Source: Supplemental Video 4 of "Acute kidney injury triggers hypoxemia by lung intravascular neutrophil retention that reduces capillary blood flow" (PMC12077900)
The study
The authors injure mouse kidneys by stopping and restoring their blood supply, then examine how neutrophils and monocytes behave in the lungs, using intravital two-photon imaging among other methods. They compare this remote lung inflammation with direct injury to the lung itself.

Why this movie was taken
It is the direct-injury comparison; no kidney injury is involved. A mouse lung kept warm without blood flow (45 min at 28°C) was transplanted into a syngeneic LysM-GFP mouse and imaged in the living animal 2 hours after reperfusion. Green: GFP-positive cells of the recipient, called neutrophils in the legend (the methods say GFP is almost exclusively in monocytes, so the identity of each green cell is not certain). Red: quantum dots injected to label blood vessels. Single panel, 3D view in a box frame. Scale bar 20 µm. The printed clock runs from 0:00:00.0 to 0:14:59.5, read as about 15 min; 47 frames, so about 20 s apart.

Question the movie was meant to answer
After direct lung injury, where are the green cells relative to the labelled vessels, and how do they move and arrange themselves?

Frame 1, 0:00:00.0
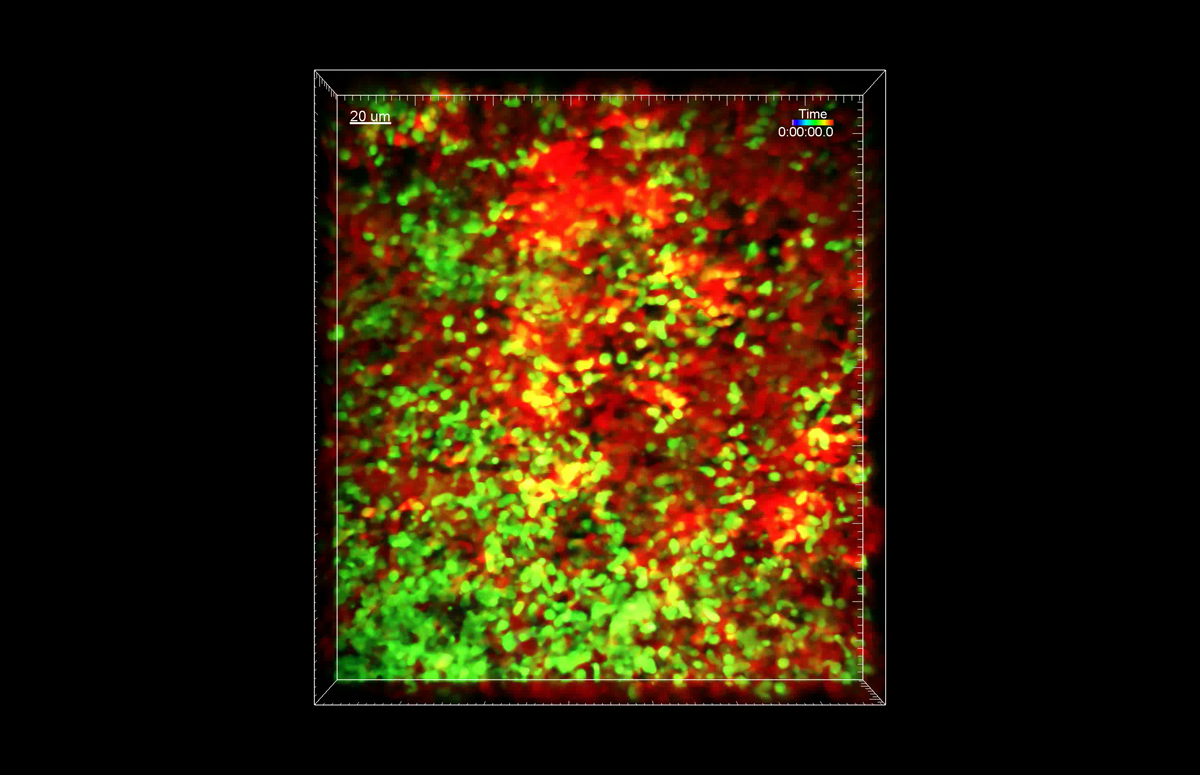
The system is the blood-air barrier of a transplanted mouse lung. Normally, a dense capillary mesh wraps thin-walled alveoli, and leukocytes squeeze through segments often narrower than themselves, so even a healthy lung holds a marginated pool of neutrophils and monocytes. Warm ischemia and reperfusion injure the graft directly. In other mouse lung grafts, donor nonclassical monocytes in the vessels recruit neutrophils through CXCL2, donor alveolar macrophages draw recipient classical monocytes through CCL2, and IL-1β from those monocytes loosens the endothelium so that neutrophils can leave (PMC8026186). Because only the recipient carries LysM-GFP, the GFP-positive cells presumably arrived through its blood within the past two hours. They may be neutrophils, monocytes or both. The movie asks where they sit relative to quantum-dot-labelled plasma, and whether they patrol, stall, leave or cluster.

Recruitment is already heavy: GFP-positive cells crowd the graft, many rounded and others elongated, and in the densest region they merge into aggregates where single outlines are lost. Sparser cells surround some strongly quantum-dot-filled areas. As a group the cells lie on slightly stronger vascular label than chance would give, yet about a third lie where it is weaker than typical; depth projection and possible signal crosstalk mean neither finding places a cell inside or outside a vessel. The quantum dots form diffuse patches rather than a crisp capillary mesh, which could reflect leak, pooled blood or blur through depth. One frame cannot show whether the clusters are growing or the cells are moving.

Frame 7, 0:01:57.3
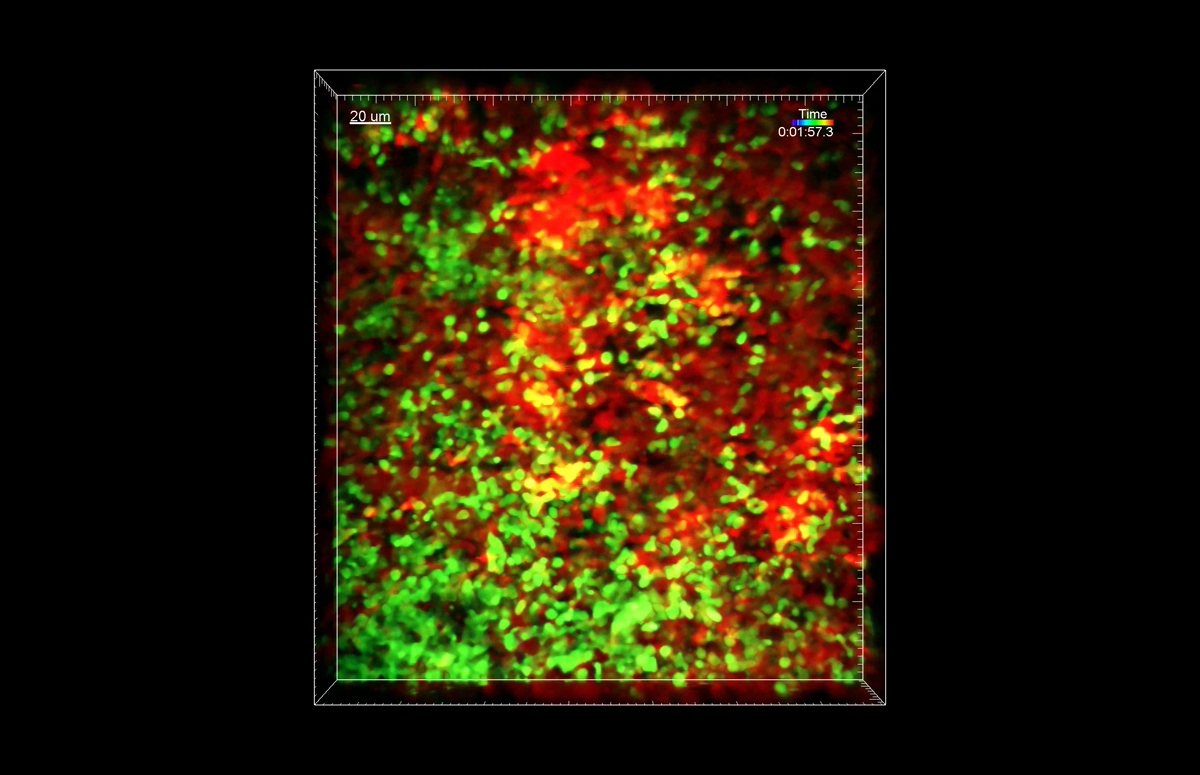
The graft now shows two behaviours side by side: most GFP-positive cells are held in place while a minority move. About four in five bright cells keep their positions to within roughly 2 µm over two minutes, including cells in the large aggregates and the compact cluster in mid-field, and a neighbouring rounded pair beyond that cluster. That is far too long for cells carried freely in blood, so they are probably adherent, wedged in narrow capillaries or already held in tissue.

Just beside the mid-field cluster, a string of GFP-positive cells lengthens into a full curve by 0:20, is still there at 0:39, breaks apart by 0:59 and is gone by 1:18, while a single cell stays on part of its course to 1:57. The cells beside it do not shift, so a change in tissue depth is an unlikely cause; the string's cells probably crawled apart or were released along a capillary curving around an alveolus. The clusters show no clear net growth, so they probably formed mainly before imaging. The quantum-dot patches also persist, with no obvious spreading that would indicate fresh leak.

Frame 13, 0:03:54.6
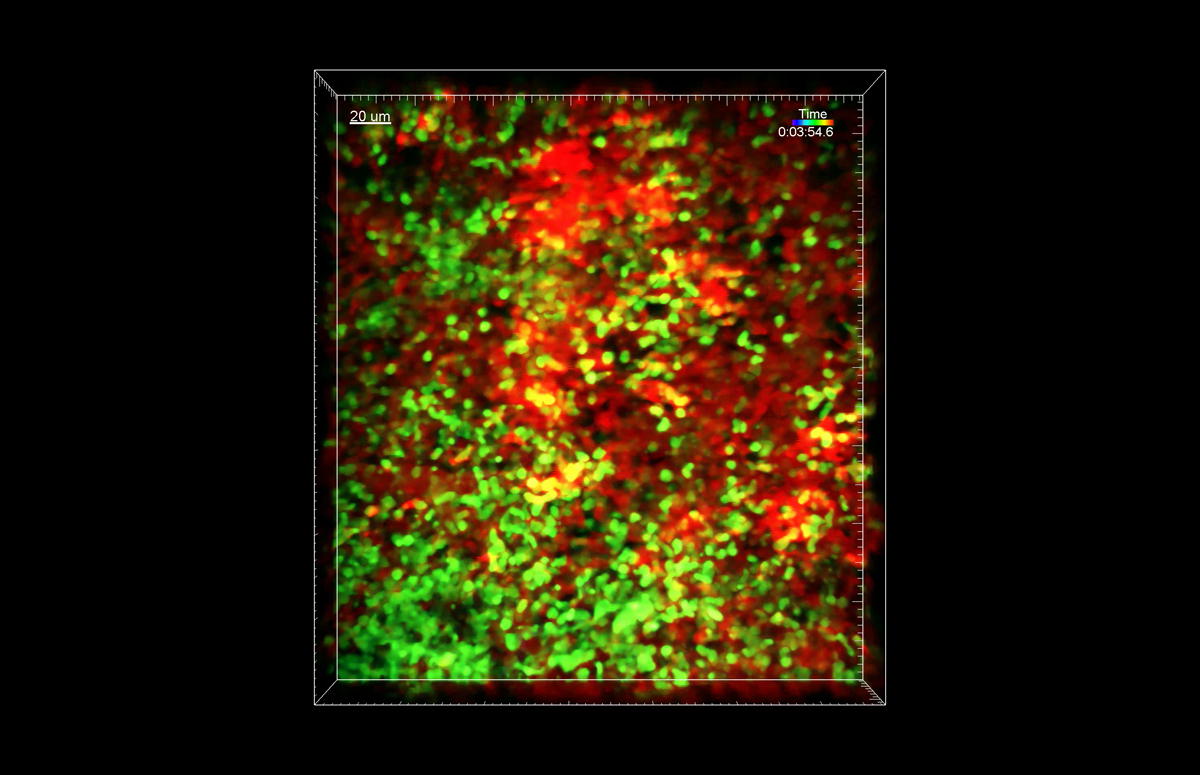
The graft keeps most of its GFP-positive cells parked while a small mobile fraction passes between them. The mid-field cluster, the cells beside the nearby quantum-dot-filled streak and the large aggregates all hold their places, now for almost four minutes, which strengthens the case for firm adhesion or trapping.

The turnover is concentrated in the sparsely occupied tissue next to the mid-field cluster. Elongated and curved GFP-positive cells appear there, a few gather into a loose, briefly branched group by about 3:15, it becomes compact by 3:35, and it has largely dispersed by 3:54. So contact alone does not make a lasting cluster here; retention probably depends on local adhesion, chemokines or capillary narrowing. Individual cells change too much in 20 seconds to follow reliably, so crawling and stop-and-go transit through capillaries both remain possible, as does movement in depth.

The aggregates show no clear net growth, and the quantum-dot patches stay put, giving no sign of fresh leak.

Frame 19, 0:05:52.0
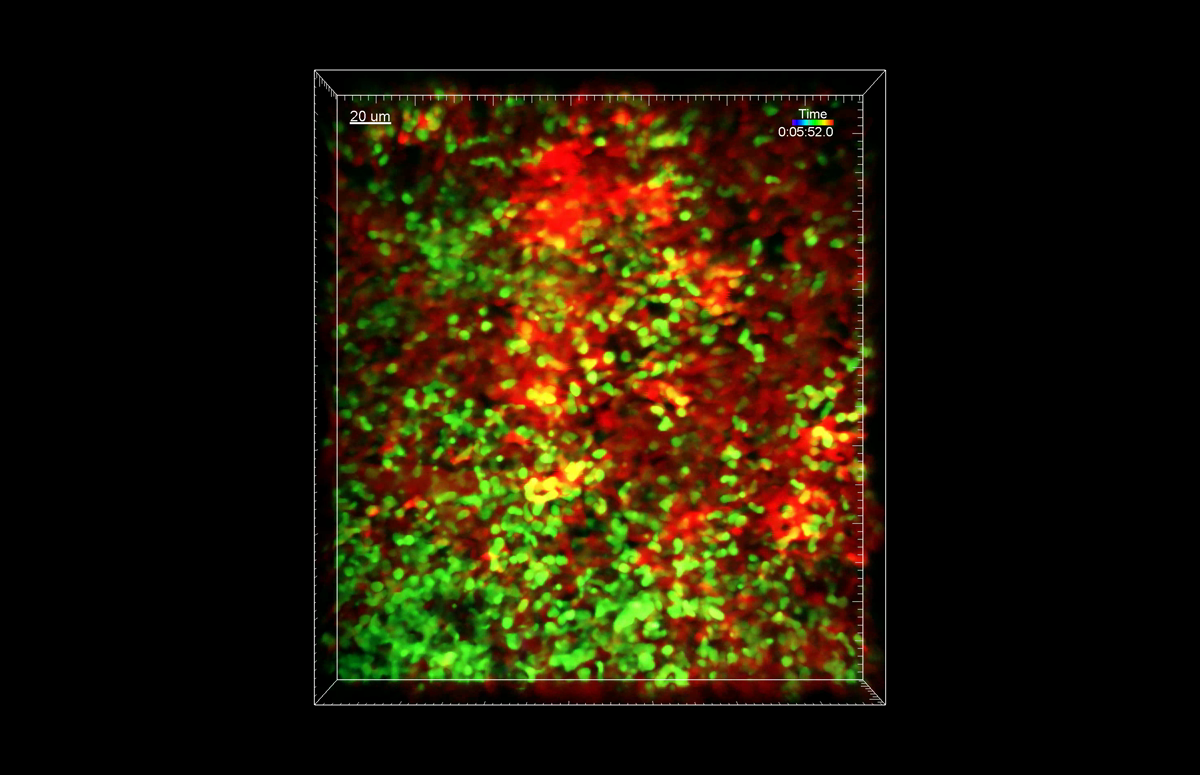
The GFP-positive cells in the mid-field cluster stay anchored but rearrange in place. One lobe, an open curve at 3:54 and still open at 4:53, becomes a nearly closed ring around quantum-dot signal from 5:13 through 5:52, when a rounded cell beside the gap appears to lengthen and meet the opposite arm. The cells may be lining or plugging a small vessel, or have shifted against one another; projection through depth cannot separate these. So the hold here is on the group, while its members are not rigidly fixed. The large aggregates still show no clear growth.

Turnover continues around it. Beside the quantum-dot-filled area near the cluster, a GFP-positive cell appears by 4:33 and lingers for over a minute, changing outline, which suggests local capture or slow crawling. On the cluster's other flank, what looks like one cell stays from 4:53 to 5:52, dims at the end and shifts only about 5 µm. That is no faster than neutrophils crawling in mouse lung microvessels, about 10 µm per minute in controls (PMC11615809). At 5:33 a second cell appears about 20 µm from it, on the former course of the early curved string, and stays to 5:52. It probably arrived by the same route, though from where is not seen.

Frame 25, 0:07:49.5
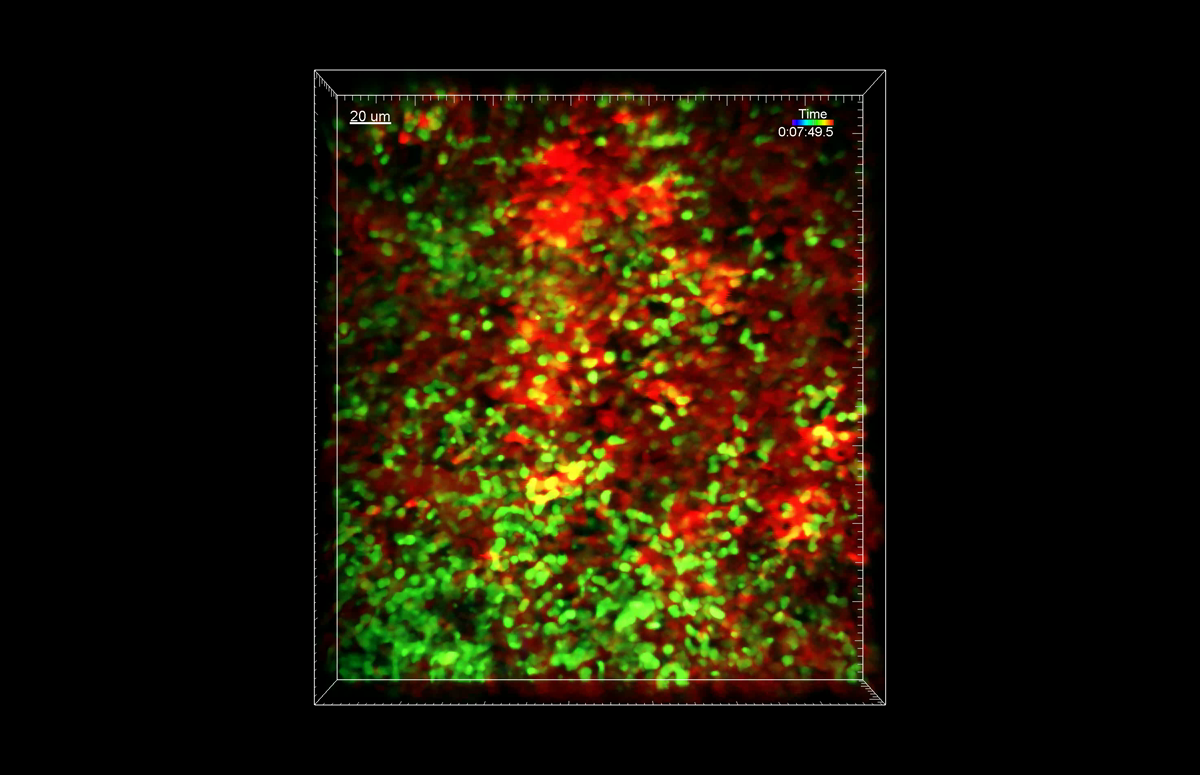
The graft's myeloid cells keep exchanging locally without net build-up: sites of retention persist while individual cells come and go. The GFP-positive cell that had lingered beside the quantum-dot-filled area near the mid-field cluster is gone by 6:11, so its arrest was temporary. Within that area, GFP overlap also shrinks and more quantum-dot signal shows through. Cells may have left a vessel and let plasma refill the space, though movement in depth could look the same.

On the cluster's other flank, the stopping place occupied at 5:52 is empty at 6:11 and filled again by a rounded cell at 6:31, which reads as elongated at 6:50. A cell stays near that spot through 7:49, bending and changing orientation. If it is one cell, it is probably adherent and probing, or deforming in a narrow capillary, rather than passing freely. It does not clearly merge with the cluster. The cluster's ring-like lobe stays joined throughout, now for more than two and a half minutes, which fits a cell stretched steadily between its neighbours better than a passing contact. The large aggregates hold, without clear growth.

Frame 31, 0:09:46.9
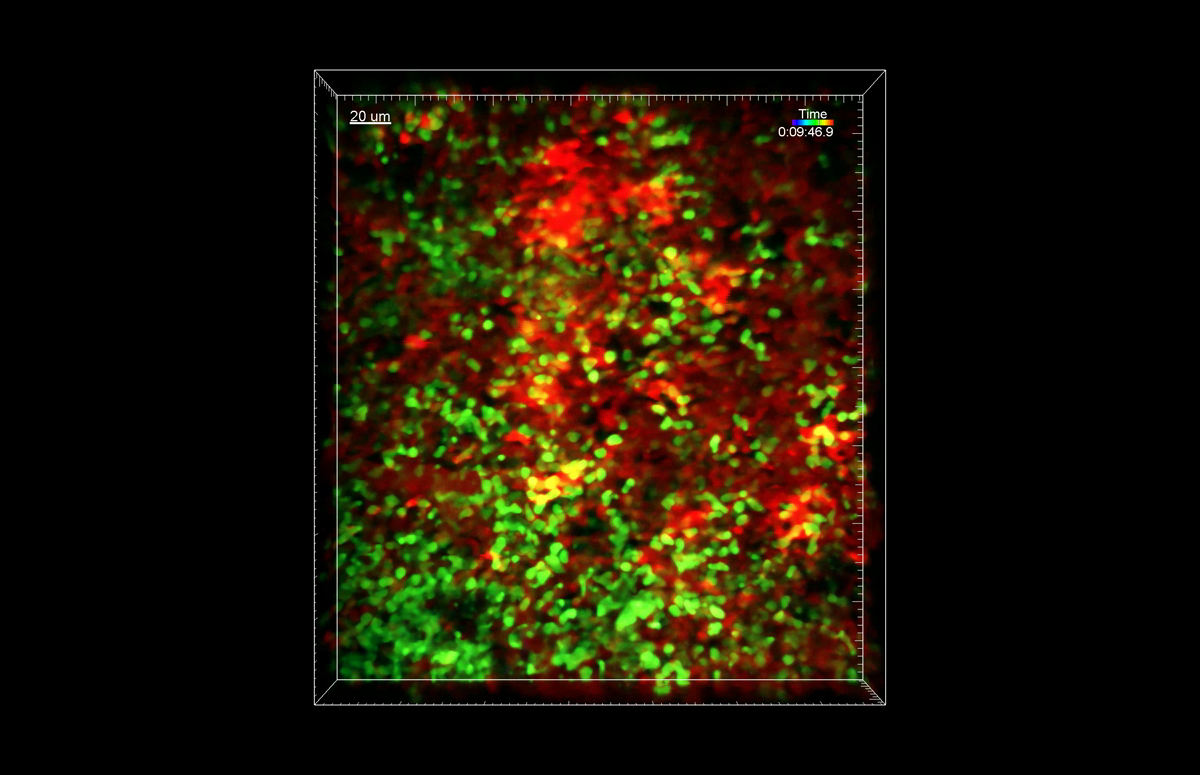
The same site beside the mid-field cluster is used repeatedly, which fits brief stops along a shared route better than one firmly held cell. The GFP-positive cell there at 7:49 is gone by 8:09, a cell occupies nearly the same spot again at 8:48 and 9:07, it is empty at 9:27, and two GFP-positive bodies stand at or beside it at 9:46. Several cells may have paused in turn, probably at a capillary bend or narrowing. Return of the same cell, or movement in depth, remains possible.

Farther out on that flank, a loose group of GFP-positive cells thins, while one rounded cell stays nearly in place from 8:48 and lengthens by 9:27. It is probably arrested but still deforming. New cells also stop at the lower edge of the nearby quantum-dot patch: they appear at 9:07 where there were few before, and at least two are still parked there at 9:46, as if caught at a vessel edge.

The mid-field cluster and large aggregates persist without clear growth, although the waist of the cluster's joined lobe thins by 9:46 as its stretched cell seems to round up. The main quantum-dot patches do not expand. Local arrivals and departures still roughly balance.

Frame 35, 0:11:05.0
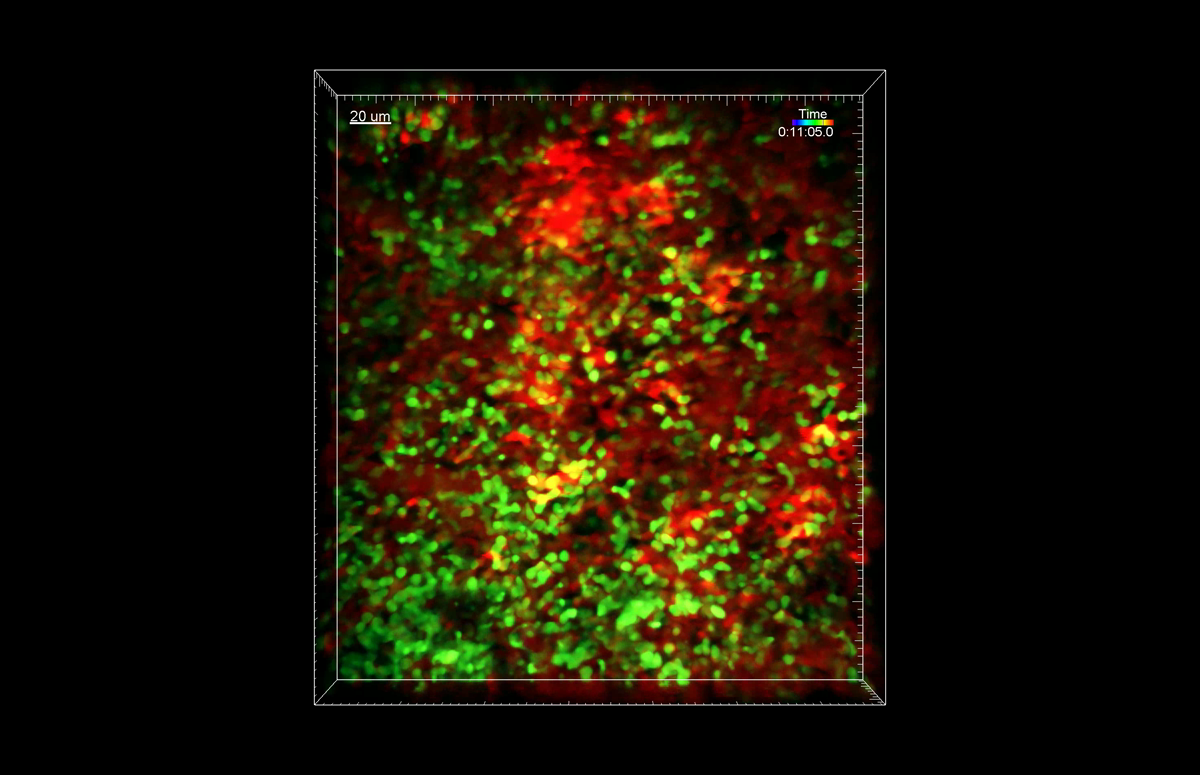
The injured graft still supports brief stops beside a persistent core of retained GFP-positive cells. Next to the mid-field cluster, one of the two bodies present at 9:46 is gone by 10:06 and the other by 10:26, and a GFP-positive cell or small group with a branched outline occupies almost the same place at 11:05. This supports a repeatedly used stopping place, probably a capillary bend or junction. The roughly 10 µm branched form could be one cell sending out processes or two or three cells touching.

On the cluster's upper flank, an elongated cell stretches by 10:06 and is absent by 10:26, as if it deformed and then slipped onward, though movement in depth remains possible. On the opposite side, a connected chain loosens into more separate cells, so contacts there are also reversible. Within the cluster, the lobe that had stayed joined since 5:13 is clearly open by 10:26, its stretched cell now rounded again. That reversibility argues against a fixed plug or vessel lining.

The cluster keeps its strong overlap with quantum-dot signal. Cells packed within a vessel could explain this, as could quantum-dot uptake or depth projection. The large aggregates show no clear growth.

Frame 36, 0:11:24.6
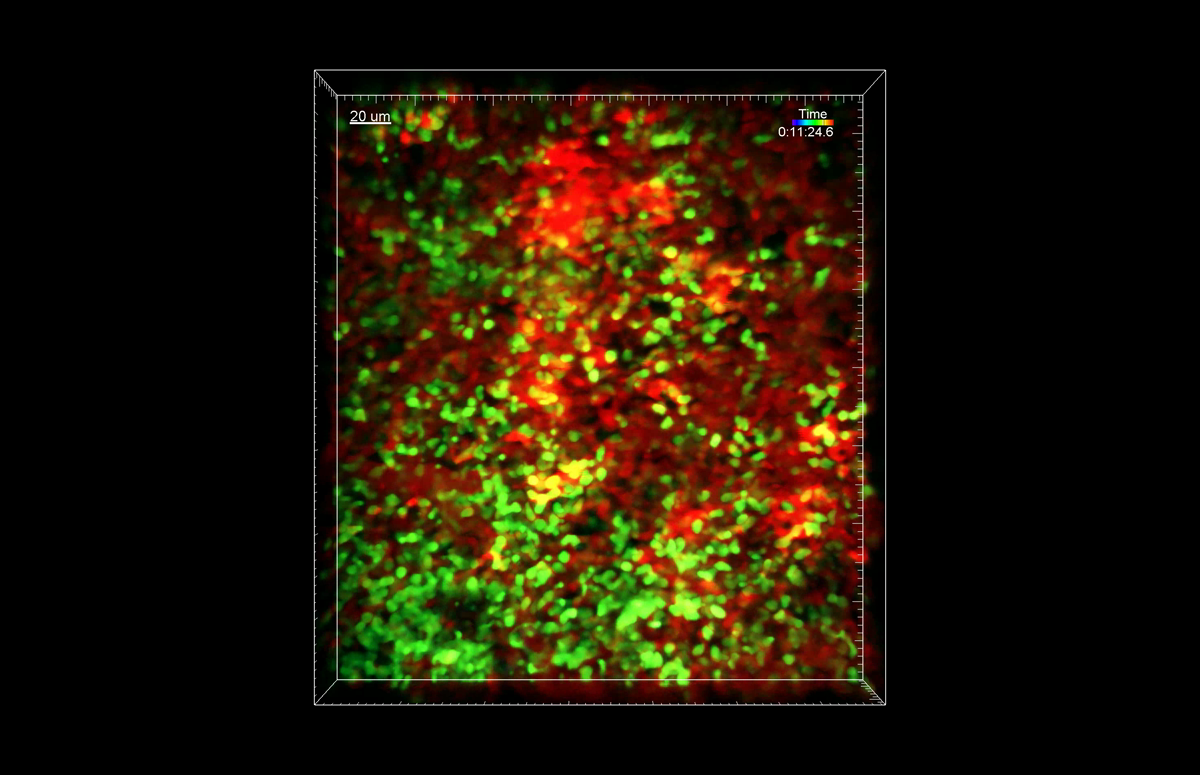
The graft's myeloid cells make another quick exchange around a retained core. The branched GFP-positive form beside the mid-field cluster is gone within 20 seconds, leaving its stopping place empty. That weakens the idea of a settled cell sending out processes and better fits two or three cells that touched briefly at a capillary junction and moved on.

On the cluster's upper flank, one elongated cell disappears while its rounded neighbour now reads as stretched, so one may have left while the other deformed, or the first may have shifted into its place. Below the cluster, a bent cell appears where none was evident as one of a nearby pair is lost. A move of about 12 µm could link them, but identity is uncertain. Beside the quantum-dot patch farther out, several cells seem to regroup more closely. GFP and quantum-dot signals both step up by about a tenth or more across the whole field here, most simply a change in illumination or focus, so the fuller look of cell groups is not recruitment.

The cluster's core and the large aggregates do not grow, so turnover remains mostly at their edges and in the sparser tissue.

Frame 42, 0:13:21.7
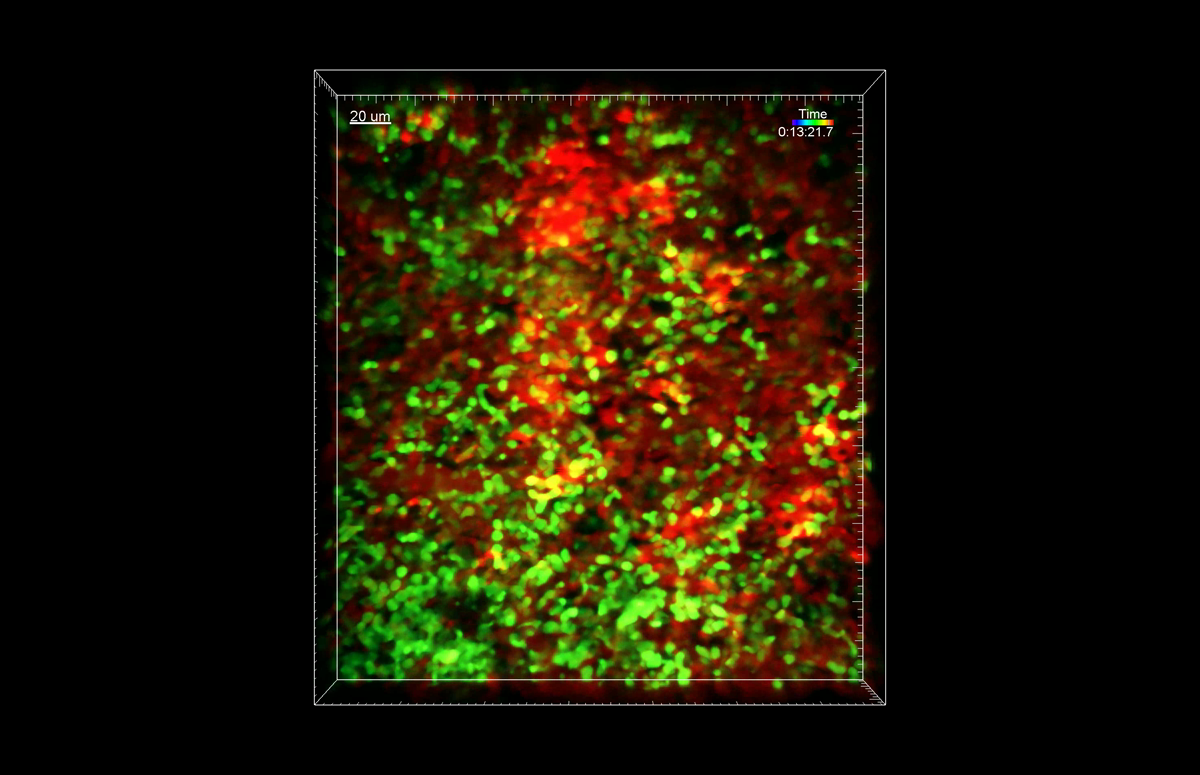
The graft's GFP-positive cells keep using set positions that look like points on vessel paths, which favours confinement along capillaries over free wandering in tissue. Below the mid-field cluster, a looser group gives way by 12:23 to a short single file of rounded cells, and the file holds its places to within about 2 µm through 13:21. Cells stalled in a narrow segment would look like this, though the file could equally lie just outside the vessel wall.

The stopping place beside the cluster, briefly and faintly occupied around 12:03 and empty at 12:23, fills at 12:43 with a cell that stays and lengthens into a bent rod through 13:21. This stop already outlasts the 20 to 40 second pauses seen there recently, so it is more likely adherent or wedged.

The quantum-dot patch on the cluster's lower flank was mostly free of cells along its far edge, but at 13:02 several appear there, and at least two still overlap it at 13:21. They probably arrived through that vessel or along its wall; movement in depth is the alternative.

The cluster keeps its open lobe and the large aggregates hold, with no clear spread of quantum dots.

